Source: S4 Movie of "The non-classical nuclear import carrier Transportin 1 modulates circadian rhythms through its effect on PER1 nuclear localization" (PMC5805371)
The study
The authors use RNAi, binding assays and live imaging in human U-2 OS osteosarcoma cells to ask which nuclear transport carriers matter for the circadian clock. They examine whether the non-classical import carrier Transportin 1 (TNPO1) and oxidative stress affect where the clock proteins PER1 and PER2 are in the cell.

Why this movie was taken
It is one of four example FRAP (fluorescence recovery after photobleaching) recordings: control or Tnpo1 knockdown cells, each with or without hydrogen peroxide. This one shows living, unsynchronized cells with shRNA knockdown of Tnpo1, treated with H2O2 (stated as 200 µM for 30 min before imaging). Green is PER1 fused to the fluorescent protein Venus. Nuclear fluorescence of individual cells is bleached and its return is followed. Single panel, confocal, 60x objective, 37°C. Methods give one picture every 2.5 min; the printed labels run from "prebleach" to t = 58 min. No scale bar is visible in the first and last frames.

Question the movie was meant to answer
After bleaching, does PER1-Venus fluorescence in the nucleus change over time under these conditions, and if so how fast and how far?

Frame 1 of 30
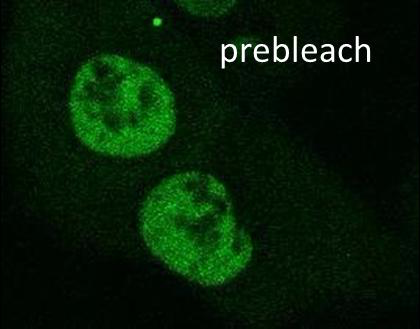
These human osteosarcoma cells hold most of their PER1-Venus in the nucleus at steady state: two whole nuclei, and the edge of a third, stand out strongly against a dim cytoplasm. PER1 is a clock repressor. From other work, it is made in the cytoplasm, carried through nuclear pores by import receptors, acts with CRY proteins against CLOCK-BMAL1 in the nucleus, and can be exported again. Its location therefore reflects import, export, retention and turnover together. TNPO1 is a carrier for non-classical import signals; here it has been knocked down, and peroxide has been present for about 30 minutes.

Within each nucleus PER1-Venus fills the nucleoplasm but is depleted from several rounded or irregular dark areas, probably mostly nucleoli. One nucleus is indented, with a small lobe.

This nuclear pool shows that reduced TNPO1 plus oxidative stress does not empty the nucleus of PER1, so other carriers or retention probably suffice, but it says nothing about rate. Bleaching will destroy the nuclear signal without removing the protein. Any return across the whole nucleus must then come mainly from unbleached cytoplasmic PER1-Venus, including newly made and matured molecules, minus what leaves. The small cytoplasmic pool may limit that return.

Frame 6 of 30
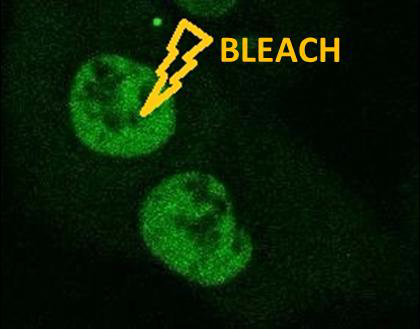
The cells' PER1-Venus distribution has not changed: the nucleoplasm is still filled, the probable nucleoli are still depleted, and the cytoplasm is still dim. The annotation announces the bleach and points at the rounder nucleus, but that nucleus still glows, so this looks like the pre-bleach image held on screen. It is not evidence that PER1 is stable over several minutes, nor that the protein resists bleaching.

The choice of target matters for what follows. If only the rounder nucleus is bleached, the indented neighbour can serve as a reference: signal lost there too would point to imaging bleaching or a general fall in PER1-Venus, whereas a return confined to the target would fit import into that cell's nucleus. Because the mark touches one point, the next images must show whether the whole nucleus goes dark. If part of it is spared, PER1 already inside could spread and mimic import.

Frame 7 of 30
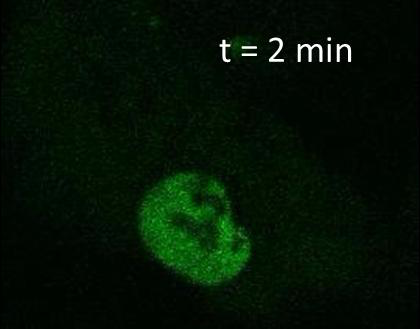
The rounder nucleus has lost nearly all its fluorescent PER1-Venus: its signal falls to about a tenth of the starting level, no brighter than the cytoplasm around it. The protein is presumably still there with its Venus destroyed, because emptying a nucleus by export or degradation in about 2 min, while the indented neighbour keeps almost 90% of its signal, is very unlikely. No bright part of the nucleus was spared, so the earlier worry about PER1 spreading from inside largely falls away. A later return would point to import, newly matured Venus, or some Venus escaping from a reversible dark state.

The nucleus at the field edge drops just as far, so it was almost certainly bleached too, although no mark pointed at it. The target cell's cytoplasm has also lost roughly a third to a half of its signal, against about a tenth in the neighbour's. Part of the import supply may therefore have been bleached. A focus shift could also dim the cytoplasm, and the fading of the nearby speck leaves that open.

By 2 min, import has not rebuilt a visible nuclear pool. The indented nucleus remains the only clear reference.

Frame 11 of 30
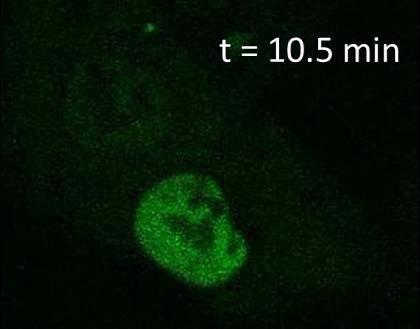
The bleached nucleus is regaining PER1-Venus: between 2 and 10.5 min its signal doubles, from about 10% to 20% of the pre-bleach level, or just over 1% per minute. At 2 to 3 min it is level with its cytoplasm. From 5.5 min the nucleoplasm emerges around dark patches, probably nucleoli, and by 10.5 min it is about 1.6 times the nearby cytoplasm. Depletion from the patches matches the pre-bleach distribution, so the simplest reading is that fluorescent molecules have been imported and are spreading through the nucleoplasm. The nucleus at the field edge brightens over the same minutes, so this is probably not peculiar to one cell.

Some of the early gain may not be import. The bleached cell's cytoplasm also brightens, as a focus change would produce, and Venus that matured or recovered from a dark state inside the nucleus would look the same.

The indented nucleus holds nearly steady, so repeated imaging or general loss of PER1 does not limit the return. Even so, only about a tenth of the lost signal has come back. Impaired import with TNPO1 depleted would fit, but so would a scarce or partly bleached cytoplasmic supply, or export of incoming PER1; this recording alone cannot separate them, nor the effect of peroxide.

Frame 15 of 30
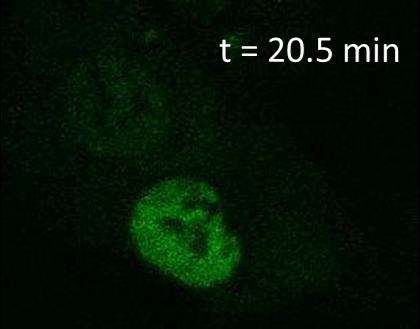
The bleached nucleus keeps regaining PER1-Venus, but the refilling has slowed sharply: it rises from about 20% to 23% of its pre-bleach level by 18 min and reads slightly lower at 20.5 min, a net pace near 0.2% per minute against just over 1% before. Recovery is therefore biphasic. A small, readily available set of molecules may have entered first, leaving import of scarce or slowly released PER1 to set the pace. Dark-state Venus recovering in place, or a focus change, could also have swelled the early part.

The nucleus now stands at up to about twice its own cytoplasm, with the probable nucleoli still dark, so PER1 is being concentrated there, not merely equilibrating. PER1-Venus, at roughly 160 kDa, should be too large to diffuse freely through nuclear pores, so this return probably reflects residual carrier-mediated import plus nuclear retention. Remaining TNPO1, other importins, or import with a partner such as CRY could supply it; Venus maturing on PER1 already inside could add some.

The indented nucleus keeps most of its signal. At 20.5 min its small lobe and the nearby speck blur and the bleached cell's cytoplasm dims, which suggests a focus shift, so the last small dip is not evidence of PER1 loss.

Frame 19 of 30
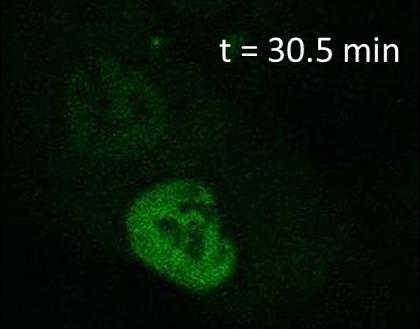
The bleached nucleus holds its small PER1-Venus pool and adds very little: from 20.5 to 30.5 min it moves from about 21.5% to 23.5% of its pre-bleach level, staying near twice its cytoplasm. That pace, about 0.2% per minute, is close to the flicker between images but similar to the previous interval, so refilling is slow and need not have stopped. The neighbour's lobe is still blurred, the bleached cell's cytoplasm still dim and the speck only partly sharper, so the focal plane probably remains displaced and may hide a little of the signal. The indented nucleus keeps its brightness, arguing against general PER1 loss; its changing dark patches fit a slightly different optical section.

Residual import may be partly balanced by export or turnover. A small fluorescent supply would cap recovery, but if it had fully re-equilibrated, the steep pre-bleach nucleus-to-cytoplasm contrast should have returned. It has not, which favours slow exchange across the nuclear envelope, unless the cytoplasmic glow is largely autofluorescence. In PER2 knock-in U-2 OS cells, weak cytoplasmic signal could not be reliably told from autofluorescence [PMC8213786]. TNPO1 depletion could contribute, but attributing this to TNPO1 or peroxide needs the companion recordings.

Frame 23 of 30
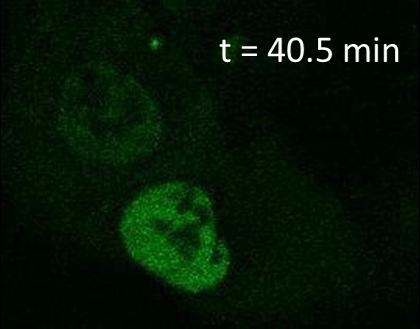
The bleached nucleus is still refilling with PER1-Venus, slowly: its signal rises from about 23% to 27% of the pre-bleach level between 30.5 and 40.5 min, and it remains far below the indented neighbour. Part of that rise is optical. It comes largely as a step at 35.5 min, when the speck brightens, the bleached cell's cytoplasm brightens and the neighbour's small lobe again shows a ring around a dark centre, as it did in the first quarter hour; all fit a return of the earlier focal plane. Comparing similarly focused images removes most of that effect: the nucleus is still about 4 points higher at 40.5 min than at 18 min, nearly 0.2% per minute. Slow net accumulation is therefore real.

The sharper view also shows that the returned PER1 is held inside the nuclear boundary and kept out of the dark patches, probably nucleoli, as before bleaching. Intranuclear distribution looks normal, and the shortfall is in how many fluorescent molecules arrive or stay. Slow import with TNPO1 depleted fits, as does a limited fluorescent supply or offsetting export. The neighbour's persistent signal shows its pool is maintained, but not whether by slow exchange or by balanced import and loss.

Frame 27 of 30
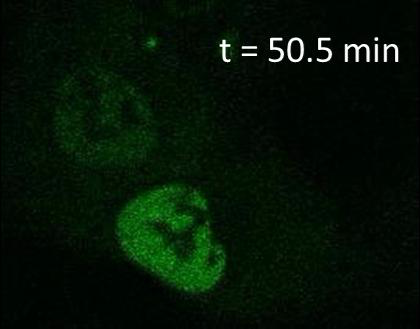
The bleached nucleus continues to gain PER1-Venus, very slowly and steadily: between 40.5 and 50.5 min it creeps up from about 27% to 28% of its pre-bleach level, just over 0.1% per minute. The nucleoplasm reaches a little over twice the nearby cytoplasm, with the probable nucleoli still excluded, but it remains far dimmer than the indented neighbour. The individual steps are small, yet they run consistently upward, which makes the stall suspected at 30.5 min less likely.

This gain does not look like a focus effect. The neighbour's nucleus stays level and its cytoplasm does not dim, and the cytoplasm right around the bleached nucleus changes little. Some of the bleached cell's cytoplasm farther out does dim, but with no matching change close to the nucleus this is not good evidence that import is draining it.

Slow, continuing accumulation fits weak carrier-mediated import with TNPO1 depleted, or gradual supply of newly made, matured PER1-Venus; export could offset either. The neighbour's nuclear pool stays bright, so peroxide is causing no obvious nuclear loss of PER1 there during imaging.

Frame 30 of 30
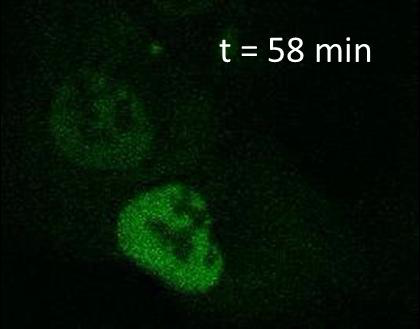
The bleached nucleus is still gaining PER1-Venus at the same very slow pace: from 50.5 to 58 min it edges from about 28% to 29% of its pre-bleach level, while the unbleached neighbour holds steady. The nucleoplasm ends at roughly two and a half times its cytoplasm, about half the pre-bleach contrast, with the probable nucleoli still dark. Nothing shows a plateau; the earlier slow rise simply goes on.

Over the whole recording, this cell regains only about a fifth of the nuclear signal it lost, and about half of that came in the first 10 min. The neighbour keeps about 85% of its signal, most of its loss falling at the bleach itself. The nucleus at the field edge, bleached at the same time, has also climbed from about a tenth to about three tenths of its start. Nuclear PER1 can thus look plentiful at steady state although few fluorescent molecules enter and stay per hour, probably because retention or slow loss preserves the existing pool. Weak import after TNPO1 depletion fits, as does a small or partly bleached cytoplasmic supply. One field under both treatments cannot assign the cause to TNPO1 or peroxide; the three companion recordings and measurements from many cells are needed.

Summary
PER1-Venus is concentrated in these osteosarcoma nuclei, nearly sixfold over the cytoplasm, despite TNPO1 knockdown and peroxide. It fills the nucleoplasm and is depleted from patches that are probably nucleoli. From other work, PER1's location reflects the balance of import, export, retention and turnover.

Bleaching cuts the rounder nucleus to about 10% of its signal by 2 min, level with its cytoplasm, while the indented neighbour keeps nearly 90%. The nucleus at the field edge falls as far as the target, so it was almost certainly bleached too. The protein is presumably still there but invisible, so a return must come from import of fluorescent PER1-Venus, from Venus maturing on PER1 already inside, or from Venus leaving a reversible dark state.

The return is weak and has two phases. The nucleus reaches about 20% of its starting signal by 10.5 min, then creeps up by about 0.1 to 0.2% per minute to about 29% at 58 min, still rising. Returned PER1 is again depleted from the patches. The system thus maintains a large nuclear pool while replacing only a small visible part of it in an hour, probably through retention or slow loss combined with slow import.

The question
Yes: nuclear PER1-Venus fluorescence returns after bleaching, but slowly and incompletely. About a fifth of the lost signal comes back in 58 min, half of that gain in the first 10 min. Frame 1 gives the starting level, frame 7 the near-complete loss, frames 11 and 15 the change of pace, and frame 30 an endpoint with no plateau. The neighbour keeps about 85% of its signal, so imaging bleaching or general PER1 loss explains little of the shortfall.

By the same kind of measurement, the bleached nucleus in the control recording regains more than half of its lost signal. Two nuclei with TNPO1 knockdown alone regain roughly 15 to 30%, and two control nuclei with peroxide roughly 10 to 25%. In these example cells either treatment alone thus goes with a weak return, and the two together look no weaker than either. With one or two cells each and different starting brightness, this is suggestive only.

The movie cannot separate slow import from limited fluorescent supply or export. Supply could matter: in mouse fibroblasts, nuclear PER2-Venus also failed to recover fully after bleaching, because over 90% of it is nuclear [PMC4963210]. A broad peroxide effect on import is plausible, but carriers differ: in HeLa cells peroxide reduced nuclear return of importin 7 and spared transportin 3 [PMC13114304]. Focus shifts make the early rate less certain than the later, steadier one.

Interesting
1. The edge nucleus recovers much like the target, from about a tenth to about three tenths of its start. It is a second hint of slow exchange in the same field. I am confident it was bleached, and less so of the numbers, because only its margin is in view. Whole-cell fields with marked bleach regions and z-stacks would test this.

2. The indented nucleus becomes somewhat smaller and more tapered in section over the hour. This could be cytoskeletal force on a deformable nucleus, or a gradually changing optical section. The ring of PER1-Venus in its lobe is not new: it is visible early, lost from about 20 to 33 min and back at 35.5 min, along with other signs of focus. Three-dimensional imaging with DNA and lamin markers, with and without actomyosin inhibition, would distinguish these.

3. The extranuclear speck dims at bleaching but returns to nearly 90% of its starting peak by 38 min, and its brightness rises and falls with that of the bleached cell's cytoplasm. Movement through focus therefore explains much of it, although partial bleaching is not excluded. Bright autofluorescent puncta also occur in unmodified U-2 OS cells [PMC8213786], so it need not contain PER1. Spectral imaging, untransfected cells and spot FRAP would tell.

